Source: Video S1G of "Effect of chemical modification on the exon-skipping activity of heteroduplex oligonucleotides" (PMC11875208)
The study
The authors pair splice-switching oligonucleotides (SSOs) containing locked nucleic acid with complementary strands of different chemistries, deliver them to cells with a cationic lipid, and test how the design of the complementary strand affects exon skipping and the behaviour of both strands inside cells.

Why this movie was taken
It is the mock control of a time-lapse series in living human HEK293 cells. These cells received Lipofectamine RNAiMAX only, with no oligonucleotide. It is a single-panel merge of phase contrast (grey) with the green and red fluorescence channels. In the other movies of the series, green is 6-FAM on the SSO, red is Alexa 647 on the complementary strand, and yellow is both together. Hoechst was added to the cells to stain nuclei, but the blue channel is not listed in the merge. Imaging was with a 20x widefield setup at 37°C, one field, every 30 min from immediately after treatment until 24 h. No clock is printed. Scale bar 100 µm. The movie was identified from file order.

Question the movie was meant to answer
What do the cells, and the green and red channels, look like over 24 h with transfection reagent alone?

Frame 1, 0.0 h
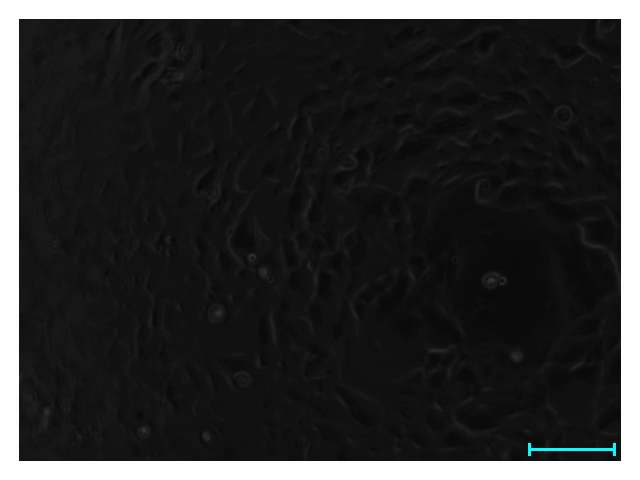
HEK293 cells, an epithelial-like human embryonic kidney line, grow as a loosely attached sheet, flattening onto the dish, gripping their neighbours and dividing roughly once a day in good culture. Here they have met only RNAiMAX, a cationic lipid that normally wraps negatively charged oligonucleotides into particles. From other work, such particles stick to the cell surface, enter by endocytosis and mostly stay in endosomes and lysosomes, while a small fraction escapes to reach the nucleus, where an SSO can mask a splice site on pre-mRNA. With no SSO or complementary strand present, this control asks what the lipid alone does to the cells, and whether autofluorescence could pass for 6-FAM or Alexa 647.

At the start the cells already form a dense, well-spread sheet, their borders outlined by phase contrast alone, and they surround a smooth gap that appears largely free of cells. A few isolated round bodies, one of them in the gap with a smaller body beside it, are probably loosely attached, dividing or dying cells; a single frame cannot separate these. Neither fluorescence channel shows visible signal, so any cellular autofluorescence lies below what this display reveals. The lipid has had no time to act, making this the baseline.

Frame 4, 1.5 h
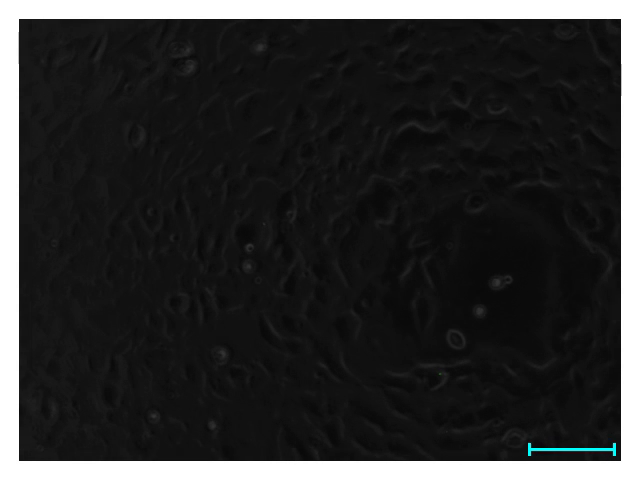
The sheet stays alive and mobile through its first 90 min with lipid: HEK293 cells reshape their borders every half hour, most obviously around the gap, where the contours shift but the opening persists. This is probably ordinary actin-driven protrusion and neighbour exchange.

One compact round body travels about 65 µm from the gap's margin into the gap, while the paired bodies already there barely move. That argues against fluid sweeping everything along; the traveller is probably loosely held, or carried by cells too thin to see here. A new oval, bright-rimmed cell lies beside it by 1.5 h, having pulled in its flat edges; mitotic rounding and weakening adhesion both fit, and no split is seen. There is no widespread rounding or detachment, so early lipid toxicity is not evident.

A single tiny speck appears in the 6-FAM channel at the gap's lower margin. No labelled SSO is present, so it is probably autofluorescent debris or detector noise, not uptake. The Alexa 647 channel stays blank.

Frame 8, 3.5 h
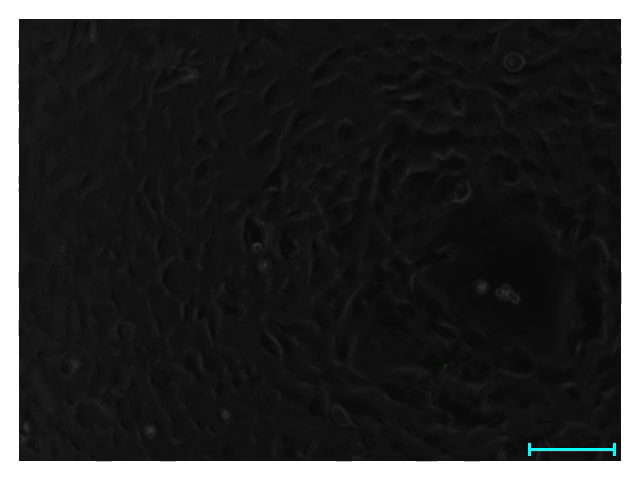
The sheet keeps turning over its shape without losing integrity, as expected if the lipid alone is well tolerated. Individual cells round and lose that shape within about 30 min to an hour. The oval cell at the gap is gone by 2.0 h, and another rounds at the lower margin at 2.5 h and is gone by 3.0 h. They probably flattened back into the sheet, though detachment is possible. Far from the gap, a rounded cell at 1.5 h looks two-lobed at 2.0 h and is no longer distinct at 2.5 h, which fits mitosis and daughter respreading. The gap stays open.

Inside it, the traveller drifts about 30 µm to lie beside the pair, whose larger member becomes a cluster of small spheres by 3.5 h. This is probably a dying cell blebbing apart, but one isolated case does not indicate lipid toxicity.

The 6-FAM speck, absent from 2.0 to 3.0 h, reappears about 11 µm away, which favours intermittently visible autofluorescent debris, though noise remains possible. The Alexa 647 channel stays blank.

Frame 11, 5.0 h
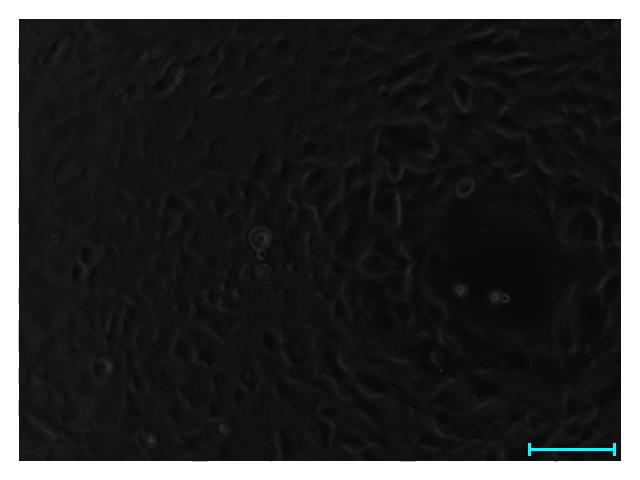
The sheet keeps cycling individual cells through rounding while staying attached overall, so at 5 h the lipid alone still shows no widespread toxicity. Far to the side opposite the gap, a cell rounds by 4.5 h and appears as two adjoining bodies at 5.0 h, probably mitosis followed by cytokinesis. Nearby, another cell rounds at 4.5 h and is still round at 5.0 h. Midway across the sheet, a third rounds progressively from 3.5 h and by 5.0 h carries concentric halos that suggest it rises above its neighbours; mitotic entry and detachment remain possible. The oval cell on the gap's upper margin keeps its closed outline.

A thin cell process reaching into the gap at 3.5 h is withdrawn by 5.0 h. The tiny ring-shaped body at its tip was already there at the start, so the process probably touched it rather than shed it. The gap is not closing. The supposed blebbing cluster is again a simple pair by 4.0 h, so my earlier reading of a cell breaking apart was premature.

The 6-FAM speck reappears near its earlier site at 4.5 and 5.0 h, favouring debris over noise. No cellular signal emerges in either fluorescence channel.

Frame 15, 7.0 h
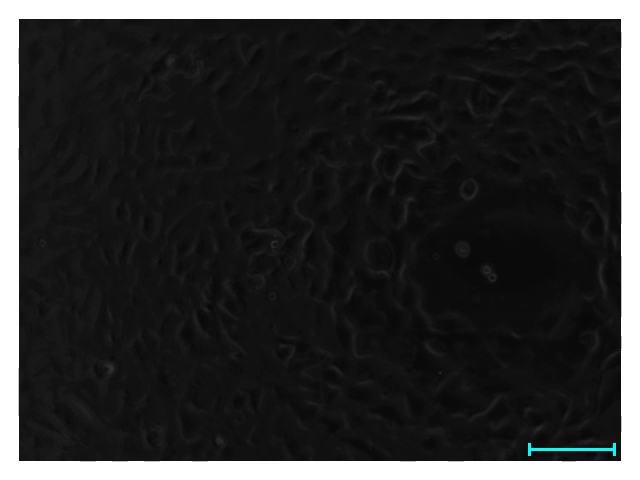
The sheet stays attached while its cells redistribute around the gap, so the lipid alone still shows no widespread toxicity at 7 h. Cells on the far side of the gap pull back broad, thin lobes between 5.0 and 7.0 h, leaving the opening wider and more oval rather than closing. This probably reflects actomyosin contraction and shifting adhesions.

The two adjoining bodies opposite the gap are indistinct by 5.5 h, which fits daughter cells respreading. The haloed mid-sheet cell loses its compact form and is a cluster of small spheres at 5.5 h, leaving one small round body among flattened outlines; partial fragmentation is likely, though division and respreading remain possible. Nearer the gap, a cell acquires a smooth, round outline about 30 µm wide by 7.0 h, perhaps rounding or swelling.

In the gap, the traveller and the still-joined pair move together toward the upper margin, about 45 and 30 µm. This shared drift weakens my earlier argument against fluid flow. The 6-FAM speck is present in every frame from 5.5 to 7.0 h, shifting by several micrometres and dimmest at 7.0 h. Such persistence supports debris over noise; cells stay dark in both channels.

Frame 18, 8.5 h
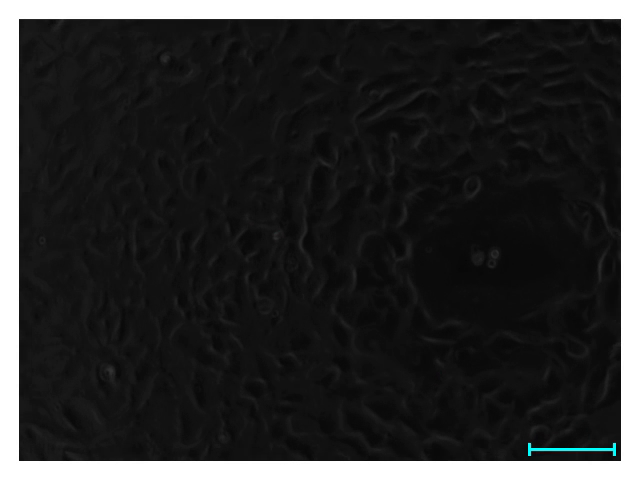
The sheet holds together as its cells keep reshaping, so lipid alone still causes no widespread rounding or detachment. The gap's margin shifts locally without advancing inward.

The smooth round cell beside the gap enlarges into an oval about 55 µm long at 7.5 h, then opens on its lower side from 8.0 h while its upper edge persists as an arch at 8.5 h. Something is still raised there, so a broad lifted or contracting cell edge, or a blister open on one side, fits better than complete flattening into the sheet. The oval cell on the upper margin forms a short tail at 8.0 h, then becomes rounder again. Having stayed rounded since early in the movie without visibly dividing, it probably has weak adhesion; normal mitosis is much shorter.

In the gap, the pair pivots by 7.5 h but stays joined. The traveller develops a lobe at 8.0 h and becomes irregular and diffuse by 8.5 h, probably blebbing or degenerating, although reattachment is possible; the pair remains crisp, so focus alone is unlikely.

The 6-FAM speck is clear at 7.5 and 8.0 h and absent at 8.5 h. Cells stay dark in both channels.

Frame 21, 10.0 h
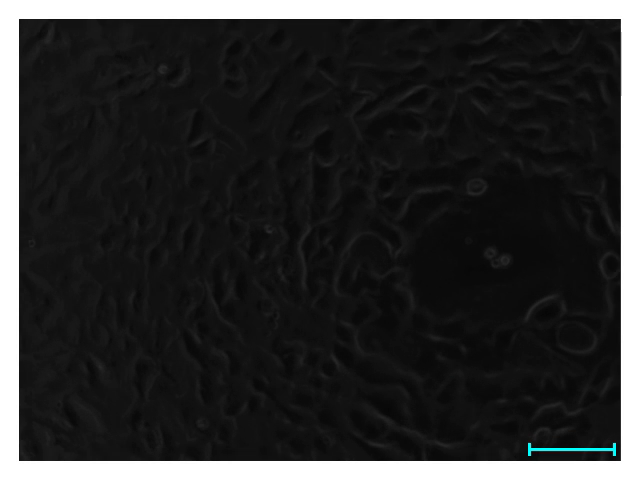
The sheet remains attached, but cells around the gap now form several large, smooth-edged outlines. On the lower margin one emerges by 9.0 h and becomes a closed oval about 45 µm long at 9.5 and 10.0 h, joined by an arched lobe at the gap's edge. A smaller round outline appears on the far side by 10.0 h, and on the sheet side the arch left by the smooth round cell widens to about 60 µm. The larger ones seem too big for ordinary mitotic rounding; membrane blisters, lifted sheet edges or fluid trapped beneath cells are possible. These changes stay local, so they do not establish lipid toxicity.

Opposite the gap, a haloed cell that has sat rounded in one place since 4.5 h becomes an irregular cluster at 9.5 h and is gone by 10.0 h. Rounding for nearly five hours before breaking up favours death and detachment over division.

The traveller regains a compact outline and comes to touch the pair, so calling it degenerating was premature. The 6-FAM speck returns below the gap at 9.0 h only. Another lies against the small round remnant in mid-sheet at 9.0 and 9.5 h, perhaps autofluorescent debris; attached cells stay dark in both channels.

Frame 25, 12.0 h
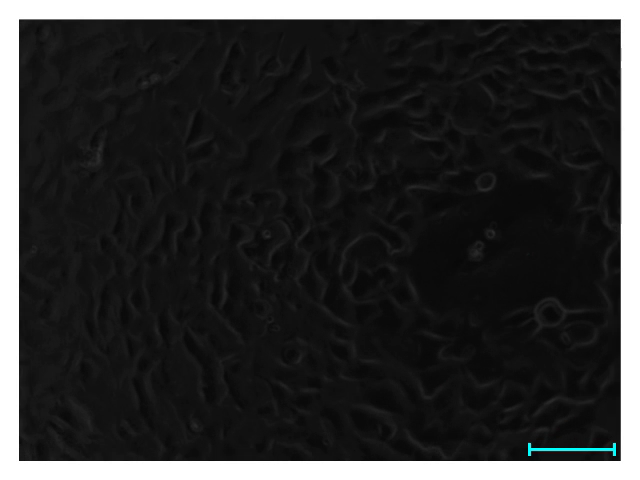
The sheet remains attached at 12 h, but a large cell or lifted cell edge on the gap's lower margin is rounding up while still anchored. The arched lobe there closes by 10.5 h, becomes round by 11.0 h and tightens to a ring about 35 µm across by 12.0 h, with thin taut strands running to either side from 11.0 h. These are probably retraction fibres or stretched attachments, so contraction now fits better than the trapped fluid I suggested, though a blister remains possible. The neighbouring oval shrinks, and the far-side round outline opens by 11.0 h.

Across the whole sheet, cell outlines have grown sharper and more separate since about 7 h. Cells may be narrowing and loosening from one another, although a focus change could contribute.

Opposite the gap, a cell rounds from 10.5 h and becomes a ragged, granular cluster at 12.0 h, probably dying. In the gap, the traveller separates from the pair, whose larger member becomes irregular.

One 6-FAM speck lies above the gap at 10.5 h, while the original one below the gap returns at 11.0 h. Recurrence at one site fits lasting debris there, with other scattered debris or noise. Cells stay dark in both channels.

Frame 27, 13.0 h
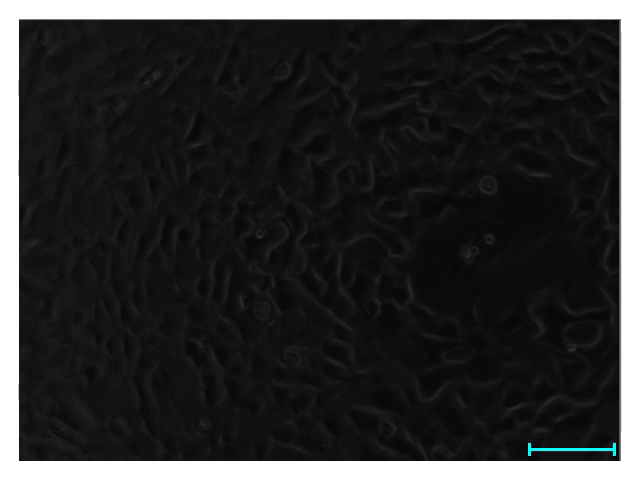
The large rounded cell or cell edge on the gap's lower margin relaxes abruptly, showing that its contraction was reversible. The tight ring opens into an irregular outline by 12.5 h, and by 13.0 h it has become a broad lobe facing the gap. Loss of cortical tension and renewed actin-driven spreading would explain this. Mitotic exit is possible, since the ring and its taut strands lasted only an hour or two, but no two daughters can be made out; collapse of a blister remains an alternative. The gap is not filled.

Opposite the gap, the granular cluster fades by 12.5 h and a dimmer one lies about 60 µm away at 13.0 h, perhaps the same remnant drifting. In the gap, the pair's larger member stays ragged while its companion and the traveller remain smooth, strengthening the case that this one cell is degenerating. The cell on the upper margin stays rounded.

The sheet remains attached, although its cells stay more separately outlined than in the first hours. Both fluorescence channels remain blank: no cellular autofluorescence is seen.

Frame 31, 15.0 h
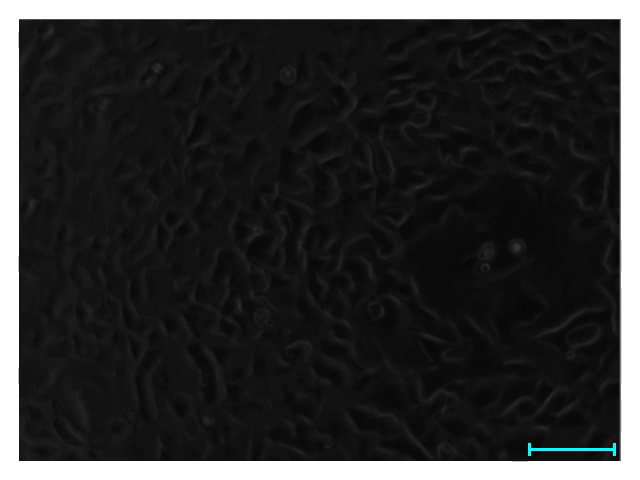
The cell that sat rounded on the gap's upper margin gives up its place there and travels about 80 µm into the gap by 15 h, step by step rather than in one jump. From 13.5 h its centre brightens as its outline becomes circular, as expected of a more spherical, raised cell focusing light. It has probably lost its remaining adhesion, which fits my earlier reading of weak attachment, though nothing here shows that it is dead.

The traveller moves about 35 µm around the ragged pair and ends against it, while the pair shifts only about 20 µm. These unequal paths argue against uniform fluid flow. A faint, curved edge sharpening beneath them from 14.0 h suggests that very thin, spread cells occupy the gap and may carry them, so it may not be truly bare.

On the lower margin, the broad lobe withdraws into a tapered outline, and a cell beside the gap rounds by 14.5 h, then partly opens. The sheet stays attached, and both fluorescence channels remain blank.

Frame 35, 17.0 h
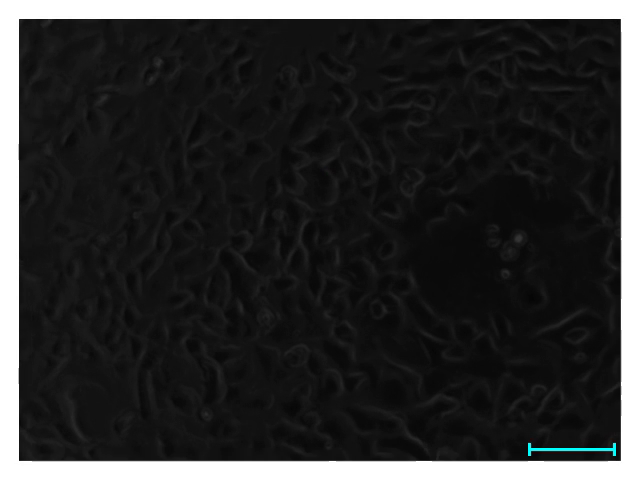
The sheet keeps its attachment at 17 h, while the loose bodies in the gap regroup. The ragged body and its small smooth neighbour shift together about 25 µm toward the cell that left the upper margin, which moves only about 10 µm; by 16.5 h it and the ragged body touch. Their adhesion to one another may hold the cluster together.

A faint smudge appears beside the ragged body at 15.5 h, becomes part of a short chain at 16.0 h, and resolves into two adjoining bodies by 16.5 h. These could be fragments of the degenerating cell. Alternatively, a thin cell has rounded up, since the faint curved edge I took for spread cells is gone by 16.0 h; carriage by such cells remains unproven.

On the sheet-side margin, a cell forms a closed outline by 16.0 h and has two lobes by 17.0 h, perhaps cytokinesis, though folding is possible. The lower-margin oval tightens. The gap stays open. A single faint 6-FAM fleck appears within the sheet at 16.5 h, again probably debris or noise; cells stay dark in both channels.

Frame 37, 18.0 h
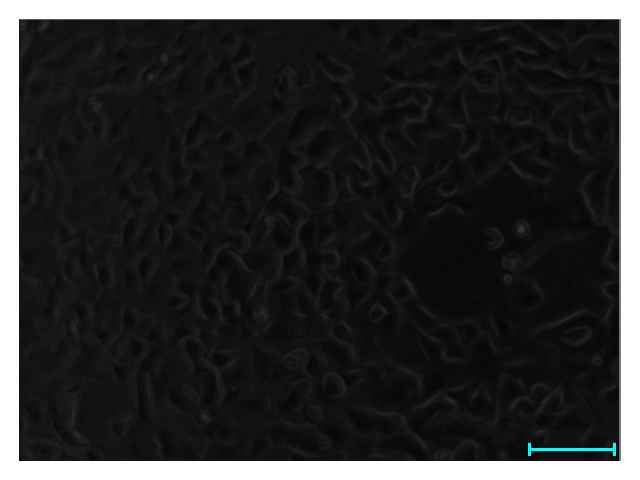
The cluster in the gap breaks up, so any adhesion I suggested between its bodies is weak or absent: the cell from the upper margin separates by 17.5 h, its distance from the ragged body growing from about 20 to 40 µm by 18.0 h. The ragged body stays close to its small smooth companion.

The two adjoining bodies beside them merge into one open crescent by 18.0 h, which favours a single cell changing shape over the separate fragments I proposed. A faint edge also now runs from the ragged body toward the far margin, probably a thin lamella, which revives the possibility that spread cells occupy part of the gap and move these bodies.

On the sheet-side margin, the two-lobed cell narrows without separating into daughters, so cytokinesis remains unconfirmed. Opposite the gap, a cell rounds by 17.5 h and is an irregular cluster at 18.0 h, either blebbing or dividing. The sheet stays attached. Apart from a barely detectable trace of the 6-FAM fleck within the sheet, both fluorescence channels are blank.

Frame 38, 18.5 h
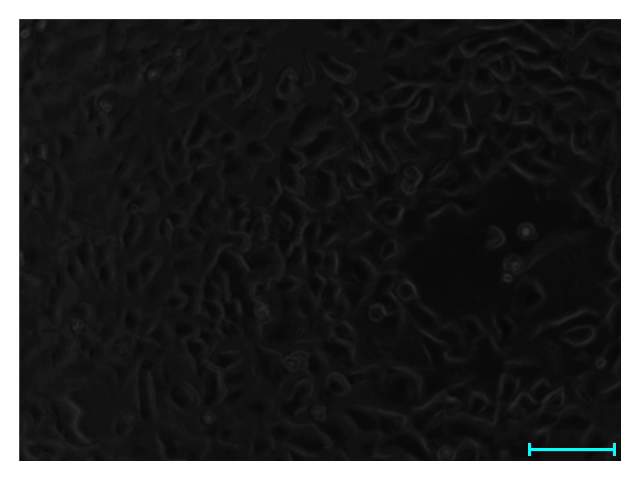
Two cells at the corner of the gap nearest the sheet round up within the same half hour, while the sheet as a whole stays attached. One, an open edge at 18.0 h, becomes a closed ring about 20 µm across. Its neighbour, angular before, turns nearly circular. Cortical actomyosin tension combined with loosened adhesions would produce this. Mitotic entry is plausible at this size, but earlier cells here rounded and flattened again, and no division is visible.

In the gap, the single-cell reading of the crescent gains support, since it keeps its form. The cell from the upper margin remains compact, and the ragged body and its small companion stay close. The faint edge beside them also persists, which favours a real thin lamella. On the far margin, a rounded lobe becomes angular, probably through local protrusion.

Opposite the gap, the irregular cluster remains without respreading daughters, so blebbing and division are still unresolved. Both fluorescence channels stay blank. There is no abrupt detachment, but cells throughout the sheet are now narrower and more separately outlined than in the first hours, so some general loosening or stress is possible.

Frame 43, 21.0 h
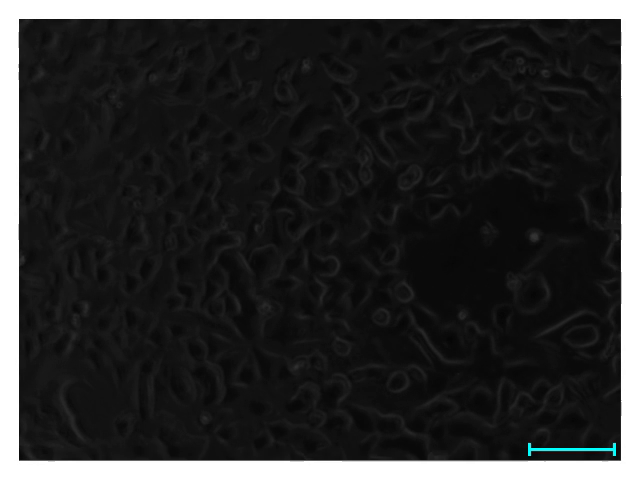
The sheet is pulling apart into smaller, separately outlined cells as well as losing cells around the gap. By 21.0 h smooth bare patches lie between cells and more compact bright bodies dot the sheet, some of them small clustered spheres above the gap that may be blebs. Well inside the sheet, cell edges converge radially on one point, clearly by 19.5 h, as if drawn by a contraction focus. Weakened cell–cell contacts under actomyosin tension would explain this; lipid, Hoechst and light exposure, or culture conditions cannot be separated as its cause.

The small smooth companion leaves the ragged body and travels about 55 µm to the lower margin, mostly between 19.0 and 20.0 h, then slides about 20 µm along it. The cell from the upper margin shifts only about 10 µm. Such selective movement fits local release and recapture by cells better than uniform flow.

The ragged body stays at the tip of the faint edge, which sharpens, further supporting a thin lamella. Beside it, an open outline closes by 20.5 h into a ring about 40 µm across, probably a contracting or lifted cell, or a blister.

The crescent turns lumpy by 20.0 h and is smaller and fragmented at 21.0 h, probably a dying cell. The two corner cells stay rounded without visibly dividing, making ordinary mitosis less likely than I suggested. Both fluorescence channels stay blank.

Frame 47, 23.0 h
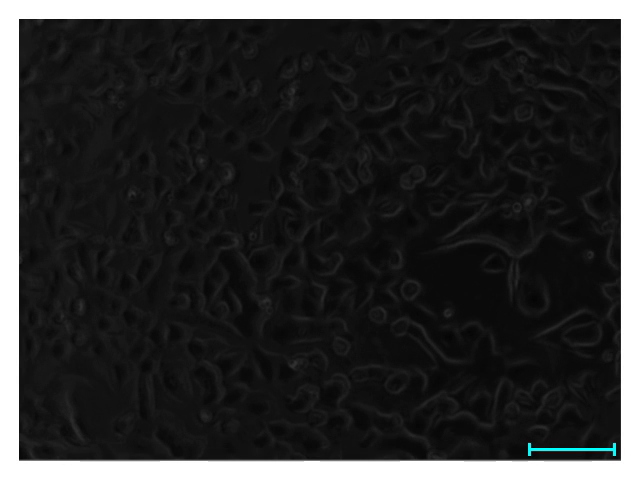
A broad, thin layer of cells probably tears loose and recoils within half an hour, exposing tension the gap had hidden. From 21.5 to 22.5 h a narrow process from the lower margin stretches until it meets the ragged body. By 23.0 h an inward-curved edge about 140 µm across spans the gap, with paired strands about 50 µm long trailing near the process's former position. Taut arcs between anchors, with retraction fibres, are typical of actomyosin-driven recoil; HEK293 cells rarely advance this fast. A floating sheet settling into focus is an alternative.

The cell from the upper margin, the ragged body and the fragmented crescent vanish from their places, while two small bodies appear nearer the upper margin, perhaps swept there. A small triangular cell, not outlined before, now shows in the area the edge has crossed. The smooth companion stays near the lower margin. My earlier description of the opening as a cell-free gap was therefore probably wrong, at least in part.

In the rest of the sheet more cells become compact and bright and the bare patches remain, although most cells stay attached and both fluorescence channels stay blank. The recoil may thus be the most visible part of a wider loosening, whose cause this movie does not show.

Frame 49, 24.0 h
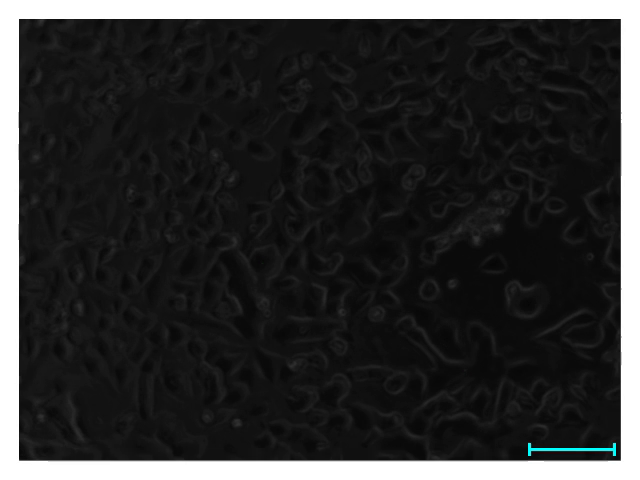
The thin sheet spanning the gap collapses completely, ending as a crumpled band against the upper margin. Within half an hour of 23.0 h its arched edge and trailing strands are gone, leaving a granular mass about 120 µm long studded with small round bodies. It then only compacts slightly by 24.0 h, so the fast phase is over. Loss of the last anchors under actomyosin tension would explain this, and it supports recoil over the floating sheet I considered. The granules may be folded membrane, blebs or the swept-up loose bodies; cell death is possible but unproven.

A small triangular cell stays in place, so it probably holds the dish independently. A compact body now joins the oval cell below, perhaps recoiled anchor material. The smooth companion shifts about 35 µm into the gap.

Elsewhere most cells remain attached, but they are narrower, separately outlined and divided by bare patches, with compact bright bodies scattered among them. Over 24 h, cells given lipid alone show no visible cellular 6-FAM or Alexa 647 signal, yet the sheet ends clearly looser than it began. Without untreated cells, this cannot be assigned to the lipid.

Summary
HEK293 cells hold a sheet together by gripping the dish and one another while actomyosin contraction and actin-driven spreading continually reshape them. With RNAiMAX alone and no oligonucleotide, most cells stayed attached for 24 h, but the sheet loosened steadily. From 0 to about 7 h it was nearly continuous around a persistent opening; individual cells rounded and often lost that shape within an hour, through respreading, division or detachment. From about 7 h cell outlines grew progressively sharper and more separate, and by 21 to 24 h cells were narrower, with bare patches and compact bright bodies between them. A large rounded cell or cell edge contracted from 10.5 to 12.0 h and had relaxed by 13.0 h. One cell on the upper margin stayed mostly rounded for about 12 h, then moved into the opening by 15 h. Some cells became ragged or fragmented, probably dying. Between 22.5 and 23.5 h, a thin layer probably spanning part of the opening recoiled into a granular band.

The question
The movie answers the fluorescence part clearly at this display setting: cells show no visible 6-FAM or Alexa 647 signal at any time. Isolated 6-FAM-channel specks appeared from 1.5 to 11.0 h, mostly at one site below the opening, with fainter flecks later; debris or noise is likely. Two sibling movies with labelled oligonucleotide show abundant 6-FAM signal, one also Alexa 647, so the blank here is informative if display settings match. Weak autofluorescence below the display range cannot be excluded.

It answers the cell-state part only partly. The cells end looser and more rounded, with local losses and the collapsed band. The same two sibling wells show similar loosening, so oligonucleotide is not needed for it. Lipid, Hoechst, illumination and culture cannot be separated without untreated cells. In other work RNAiMAX with oligonucleotide left about 89% HEK293 viability (PMC6222501), while Hoechst slowed proliferation in other cells at 57 nM (PMC11468280). Attachment does not prove viability.

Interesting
1. The recoil at 22.5 to 23.5 h suggests that thin cells bridged the opening under tension. I am moderately confident of recoil, less so of its cause; a settling floating sheet could look similar. Membrane and actin labels, faster imaging and myosin inhibition would test it.

2. Cells become more separately outlined from about 7 h onward, and cell edges converge on a point inside the sheet by 19.5 h, which could mean weakening cell–cell contacts under tension, compaction or stress. Confidence in the change is fairly high, although focus may contribute; confidence in its cause is low. Untreated and Hoechst-free fields, with cadherin imaging and a viability dye, would help separate these causes.

3. The upper-margin cell stays mostly rounded for about 12 h without visible division before moving away. Prolonged weak adhesion seems likelier than ordinary mitosis, but mitotic arrest remains possible. Confidence in the long rounding is fairly high, assuming the same cell was followed; its outline opens briefly at 3.0 h. A chromatin reporter with an adhesion marker and a death dye would distinguish arrest, weak attachment and dying.

